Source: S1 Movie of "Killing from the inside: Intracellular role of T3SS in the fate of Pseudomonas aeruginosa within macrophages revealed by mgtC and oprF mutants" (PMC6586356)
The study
The authors follow the fate of the bacterium Pseudomonas aeruginosa after it is taken up by cultured macrophages, using live and electron microscopy, and compare wild-type bacteria with mutants.

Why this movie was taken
It is part of the basic description of infection with wild-type bacteria. J774 mouse macrophages were infected with wild-type strain PAO1 expressing GFP (green = bacteria). After 25 min of phagocytosis, cells were washed and kept in medium with gentamicin, which kills bacteria remaining outside cells, at 37°C and 5% CO2. Single panel: green fluorescence over a grey image of the cells (probably transmitted light; not stated for this movie), widefield microscope, 63X objective. Imaging began 3 h post-phagocytosis and ran about 10 min, nominally one frame per 30 s (21 frames). The printed clock (minutes:seconds.milliseconds) starts at zero and ends at 10:36.756. A scale bar is drawn, but its length is not stated for this movie.

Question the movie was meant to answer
What, if anything, happens to the macrophages and to the green bacteria during these ten minutes, and on what time scale?

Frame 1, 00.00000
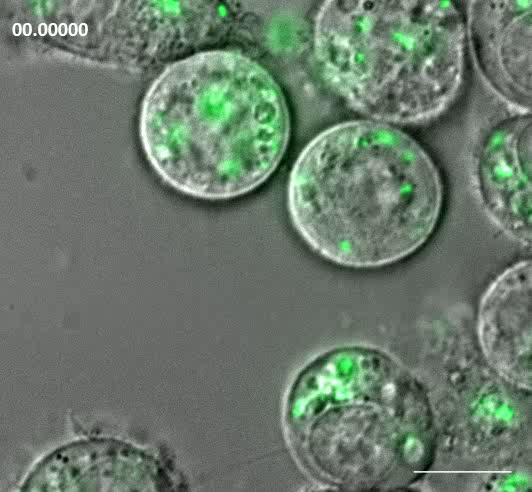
J774 macrophages normally engulf bacteria into phagosomes, which acidify and fuse with lysosomes so that their contents are killed and digested. *Pseudomonas aeruginosa* is often treated as an extracellular pathogen, but other work shows it can survive for some time inside host cells. It can also damage them, for example with its type III secretion system, which injects toxins and can trigger inflammasome-driven death. The experiment asks which side prevails three hours after uptake. Because gentamicin enters macrophages poorly, bacteria inside an intact cell are largely protected, whereas any that get out are exposed to it.

At this moment most macrophages still hold together: their outlines are continuous, the cytoplasm is granular, and the nucleus of the lower central cell has a clear border. Beside that cell, granular debris without an outline still holds bright bacteria, so one macrophage has probably lysed already. GFP-expressing PAO1 lie within most of the intact cells, as a few separate spots in one round cell and as a dense cluster beside the nucleus in the lower central one. The smooth cell at the right edge and the partly visible cell at the upper right show no clear bacterial spots. Some signal borders round vacuoles, which fits phagosomes, but this image cannot tell vacuolar from cytosolic bacteria, and GFP alone does not prove they are alive. Several cells are strikingly round and smooth-edged, while others remain spread or keep ragged surface projections. The rounding may reflect infection stress or weakened adhesion, though J774 cells are often round anyway.

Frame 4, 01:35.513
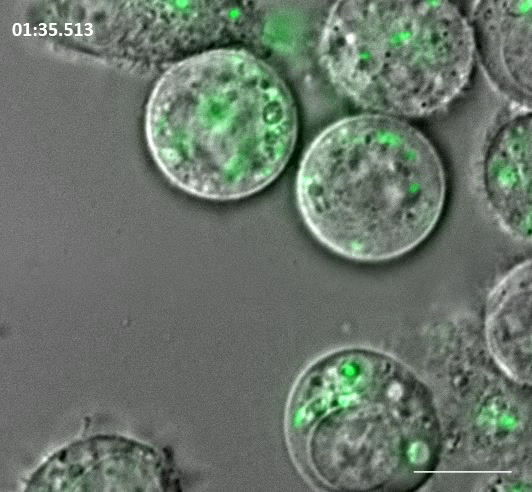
Over these 95 seconds no macrophage breaks open, and the bacteria stay inside. In the two smooth round cells, the GFP-expressing PAO1 keep nearly the same positions relative to one another and to the vacuoles. These bacteria are therefore not swimming freely on this time scale. They are probably held in phagosomes or by dense cytoplasm, and their stillness cannot tell us whether they are alive.

The ragged-edged cell above them is livelier: its granules, vacuoles and bacterial spots rearrange from one frame to the next, and its margin changes slightly. The infected cell at the right edge also reshuffles its contents. Such movement would fit continued vesicle transport and cytoskeletal activity, although cell rotation or a focus shift could contribute. In the lower central cell, the dense cluster stays beside a still-bordered nucleus. Averaged over the field, GFP dims by about a quarter, and it dims in the old debris as well as in most intact cells, so bleaching is a likelier cause than bacterial killing.

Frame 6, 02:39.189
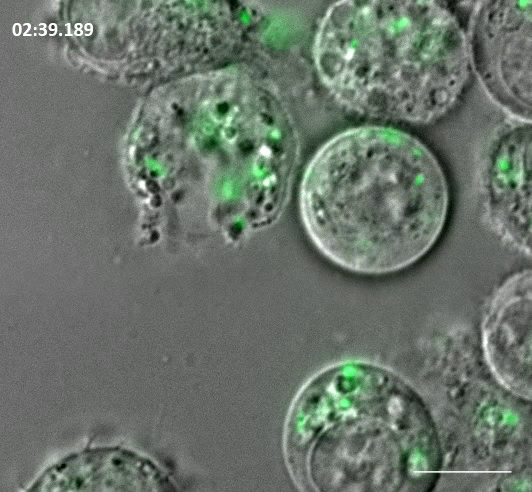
The smooth round macrophage touching the ragged spread cell bursts. At 02:07 it is still a tight sphere with its bacteria in place; one frame later, at 02:39, its smooth round outline has collapsed into an irregular remnant, open toward the cell-free medium. Rupture therefore took about 32 seconds or less, and the sphere's width had stayed constant to within about 1% over the preceding two minutes, so swelling gave no warning. The remnant looks pale between scattered granules, as expected if soluble cytoplasm escaped. Total GFP over the cell falls only by about a tenth across the burst, so most bacteria are probably still trapped there, but now exposed to gentamicin.

A sphere giving way this abruptly suggests lytic death: membrane damage lets in water until the plasma membrane fails. Inflammasome-driven pores or bacterial toxins could both do this, and the movie cannot separate them. If the rounding noted earlier was swelling, it was complete before the movie began; in pyroptotic mouse macrophages, movement stops and swelling starts at pore formation, several minutes before overt lysis (PMC5682879). The adjacent round cell and the lower central one remain intact, so lysis is not synchronous.

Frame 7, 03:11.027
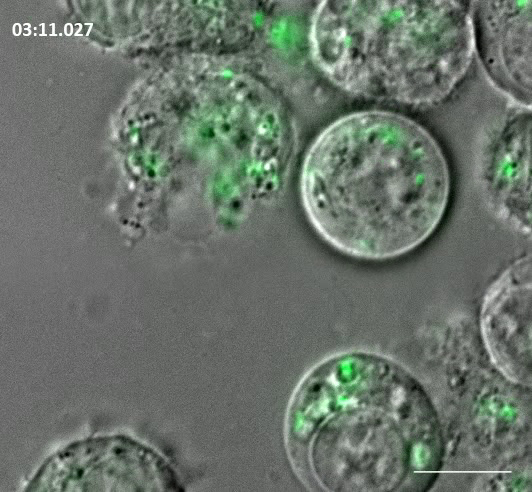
The burst macrophage now passes from sudden rupture into slower disintegration. A smooth stretch of membrane still bounds it beside the round neighbour; it looks fainter than at 02:39, though a focus shift may explain that. The opposite margin has frayed into granular debris, and the lower edge grades into the medium. With no intact membrane to hold ion gradients or anchor a working cortex, the remnant is probably loosening passively as contents diffuse away.

Most GFP-expressing PAO1 nevertheless stay clumped among the granules and none is seen swimming off, which supports their being held by residual vacuoles or cytoskeleton. In other work, organelles likewise stay inside pyroptotic corpses while soluble proteins leave (PMC10611922). The hazier GFP signal in the middle of the remnant could be bacteria out of focus or GFP leaking from damaged bacteria; these frames cannot separate the two.

The adjacent round macrophage keeps its smooth, closed outline and its bacterial spots in place, even while touching distance from the lysed cell. Thus, lysis has not spread to it within about half a minute.

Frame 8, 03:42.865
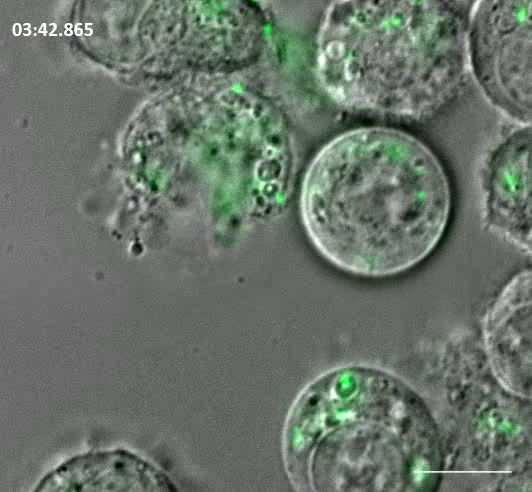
The burst macrophage keeps its general shape, and some of its compartments prove to have survived rupture. On the flank facing the round neighbour, distinct round vacuoles stand out again, with one bright GFP-expressing PAO1 spot beside them. A similar row of vacuoles lay on this side before the burst and they look no larger now, so they are probably the same compartments coming back into focus rather than new swelling. The smooth boundary there is still visible, so part of the envelope persists a minute after rupture.

The GFP in the middle of the remnant is more diffuse, and the cloud between the two upper cells has spread from a compact blob into a faint streak. Leakage from damaged bacteria is possible, but bacteria moving out of focus would look similar.

The adjacent round macrophage remains sealed, with its bacteria in nearly the same arrangement, so a minute beside a lysed cell has not triggered its rupture.

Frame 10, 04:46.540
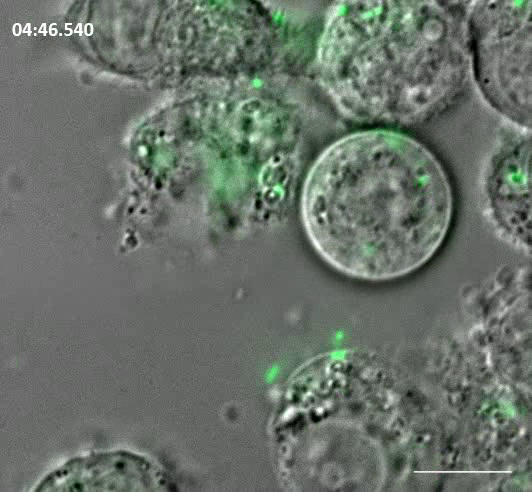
The lower central macrophage lyses. At 04:14 its outline is still smooth and its nucleus still bordered; by 04:46 much of the boundary has dissolved into granules, with only an arc of envelope left. The GFP-expressing PAO1 that seem to straddle the margin at 04:14 are not a breach: from that frame on, the GFP image sits too high in all cells by about a tenth of a cell width, and allowing for this returns the signal to the vacuole beneath the membrane. With the same allowance at 04:46, one rod lies at or just outside the broken margin, on a small refractile body, while the others lie on or inside it. Release is therefore slight so far, but all are now exposed to gentamicin. The dense cluster beside the nucleus is gone from view, whether expelled, dispersed or out of focus. The nucleus persists but looks paler and smoother inside, probably as its contents equilibrate with the medium.

Another GFP-bearing rod lies in the open medium at 04:14, before this cell breaks, so it came from elsewhere; it is gone one frame later.

The smooth macrophage at the right edge, with no clear bacterial spots, had already become ragged by 04:14 and is granular and bleb-covered at 04:46, so it probably lysed too, slightly earlier. Clustered lyses could reflect similar timing of injury or signals between cells. Yet the round macrophage beside the first remnant stays sealed, so contact with a burst cell is not enough to trigger prompt rupture.

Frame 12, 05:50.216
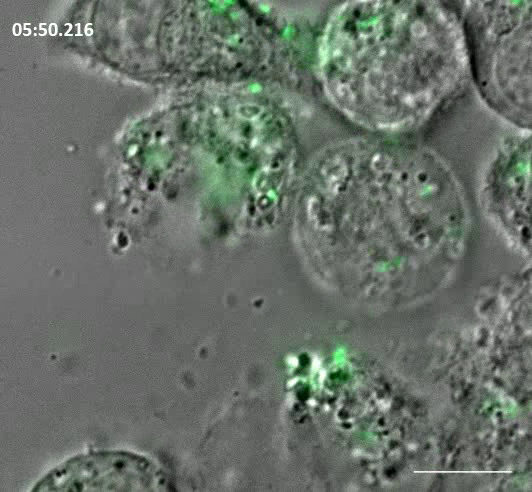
The round macrophage beside the first remnant now lyses, about three minutes after its neighbour. At 05:18 it is still a tight, sharply outlined sphere, having widened by less than 3% since that burst; at 05:50 it is a pale ghost, roughly a fifth wider, with a faint rim. That points to membrane failure: water enters and soluble protein leaves, so the interior comes to match the medium optically. Unlike the first cell, it keeps a round envelope, so its membrane probably became leaky without tearing wide open. Its vacuoles stand out more clearly, and GFP-expressing PAO1 remain inside at roughly their former sites; the lower group now resolves into short rods, through slight release or focus.

The lower central macrophage disintegrates further. By 05:18 its nuclear outline is gone, through nuclear rupture, displacement or focus. Bacteria and refractile granules stay clumped at its upper edge, and the rod seen at the broken margin can no longer be told apart, so whether it drifted off or joined the clump is unknown.

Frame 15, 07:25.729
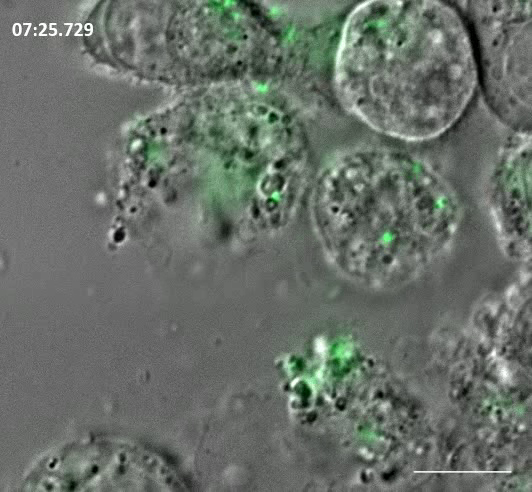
The second lysed macrophage deflates after its burst. Its pale ghost shrinks to roughly four-fifths of its width at 05:50, most of this within about a minute, and its granules crowd together. With a leaky membrane no longer holding osmotic pressure, the envelope probably relaxes around the remaining cytoskeleton and organelles as soluble contents leave. The GFP-expressing PAO1 shift inward with it, and the lower rods now form one compact spot, so they stay trapped. Swelling was thus abrupt, while collapse takes about a minute. Single rod-shaped bodies, probably freed bacteria, also appear in the open medium at 06:22 and 06:53, so retention in the remnants is not complete.

Meanwhile the livelier macrophage above loses its ragged skirt by 06:53 and becomes a smooth, sharply rimmed sphere. The others looked like this before bursting, so it may be next, though its membrane still looks intact. The spread cell's pointed edge also retracts, suggesting weakened adhesion. The macrophage at the lower left widens and its dark rim fades by 07:25, perhaps early lysis, although focus could contribute. The older remnants change little.

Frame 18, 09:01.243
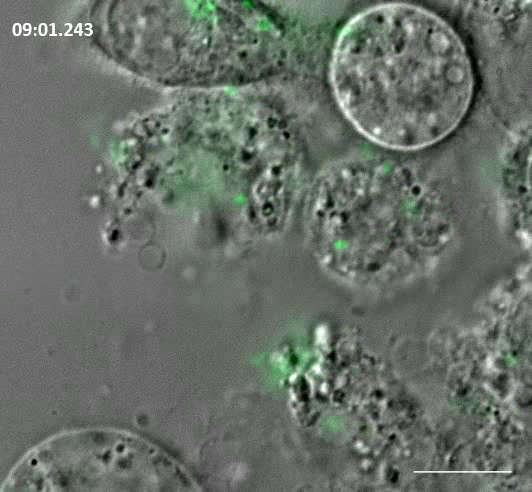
Another macrophage probably lyses, while two others show the earlier changes in shape and size. The cell touching the tight sphere on its far side, in which no bacteria could be made out, has a firm margin and visible nucleus at 07:25; by 07:57 its outline is faint, and by 08:29 both are largely gone, another rapid change on the scale of half a minute. If it was uninfected, intracellular bacteria are not needed for lysis, but part of it lies out of view. The tight sphere becomes more evenly circular yet stays sealed two minutes after losing its skirt, so rounding precedes lysis by a variable delay, if it leads there at all. The spread macrophage now loses its projections and smooths its margin, suggesting detachment or cortical tension. The lower-left cell keeps widening gradually, fitting water entry.

The second lysed macrophage progresses from deflation to disintegration, its envelope fraying into granular lobes. Between 08:29 and 09:01, GFP-expressing PAO1 in unrelated cells all jump equally in one direction while the cells stay put; this is image misregistration, not bacterial escape or swimming.

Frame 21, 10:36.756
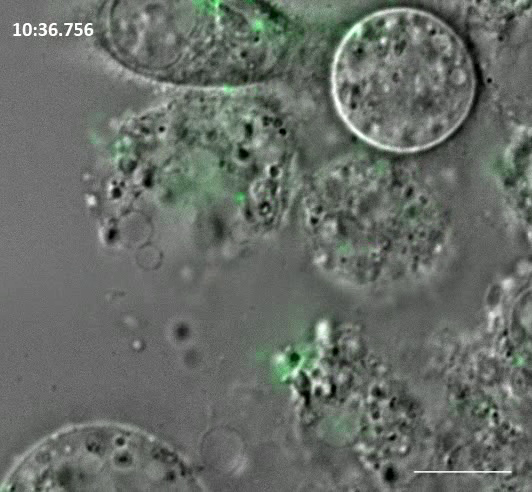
The macrophage population ends the movie in mixed states. The tight spherical macrophage still holds its sharp rim, contents and GFP-expressing PAO1 nearly four minutes after it was first seen without its skirt, so rounding does not commit a cell to immediate lysis. The spread cell keeps its nucleus and smooth margin, and the lower-left cell widens only slightly. In the second lysed macrophage, the coarse lobes break down into more evenly scattered granules, a slow passive decay with no further burst.

At 09:33 two rod-shaped bodies, probably bacteria, appear in the open medium, one with GFP beside it; both are gone by 10:04. The gap between that rod and its GFP equals the upward misalignment seen in all the cells, so it is one GFP-expressing bacterium and the gap is no sign of motion. Leaving view within one frame fits swimming or drift alike, since small round particles come and go as quickly. Elsewhere the GFP pattern again shifts sideways as a block, and most bacteria stay in debris.

Across the movie, macrophages lyse asynchronously: visible rupture takes about half a minute or less, disintegration takes minutes, and bacterial survival remains unproven.

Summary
Macrophages enclose bacteria in phagosomes to kill them, but here several J774 cells fail first. At the start, most cells are intact and most hold GFP-expressing PAO1, although granular debris beside the lower central cell suggests an earlier lysis. One round macrophage bursts open between 02:07 and 02:39. The lower central cell lyses between 04:14 and 04:46, with one rod at or just beyond its broken margin, and the first cell's round neighbour becomes a pale ghost, about a fifth wider, between 05:18 and 05:50. Two more cells, without clear bacterial spots, probably lyse, one by 04:46 and one by 08:29. Each clear failure fits within one frame interval, about 32 seconds, as expected if a damaged membrane lets water in until it gives way. Remnants then deflate and fragment over minutes, and most visible bacteria stay in the debris. By 06:53 another cell has lost its ragged projections and become a tight sphere, yet it is still sealed at 10:36. Lysis is therefore asynchronous.

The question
For the macrophages, the movie answers clearly: cells lyse one after another, with visible failure in about half a minute or less and disintegration over minutes. The frame pairs 02:07–02:39, 04:14–04:46 and 05:18–05:50 show it best, all in cells that held bacteria. The 32-second interval gives only an upper limit on rupture time.

For the bacteria, the answer is partial. Single rods appear in the open medium from 04:14, some with GFP, each for one frame, but most visible signal stays with the remnants. From 04:14 the GFP image sits above its cells, with extra sideways jumps at 09:01 and 10:36, so apparent escapes across a margin must be discounted. GFP also fades to roughly a fifth to two-fifths of its starting level in intact cells, remnants and old debris alike, which fits bleaching better than killing. Swimming, survival, and a vacuolar or cytosolic location before lysis are not resolved. The movie has no uninfected or mutant cells for comparison, so it cannot show that bacteria, or which bacterial factor, cause lysis.

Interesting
First, macrophages fail in different ways. The first cell keeps a constant width, then tears open, whereas its neighbour keeps a round envelope, widens abruptly, then shrinks mostly within the next minute. This may reflect large tears versus smaller leaks. I am confident of the difference, not the cause. Faster imaging with a membrane dye, propidium iodide and osmoprotectants of different sizes would test it.

Second, loss of projections and rounding may mark a cell approaching lysis. In other macrophages, movement stops when gasdermin pores form, minutes before lysis (PMC5682879). Confidence is moderate to low: one cell rounds by 06:53 but survives the movie, and J774 cells are often round anyway. Tracking many infected and uninfected cells, with calcium and caspase-1 reporters, would show whether rounding predicts death.

Third, many bacteria stay in the debris after lysis, as at 07:25. Residual vacuoles or cytoskeleton might hold them, as pyroptotic corpses retain organelles (PMC10611922), and perhaps slow gentamicin's access. Retention is fairly certain; protection is speculative. Phagosome-membrane labels, viability dyes and culture of bacteria recovered from remnants could test both.

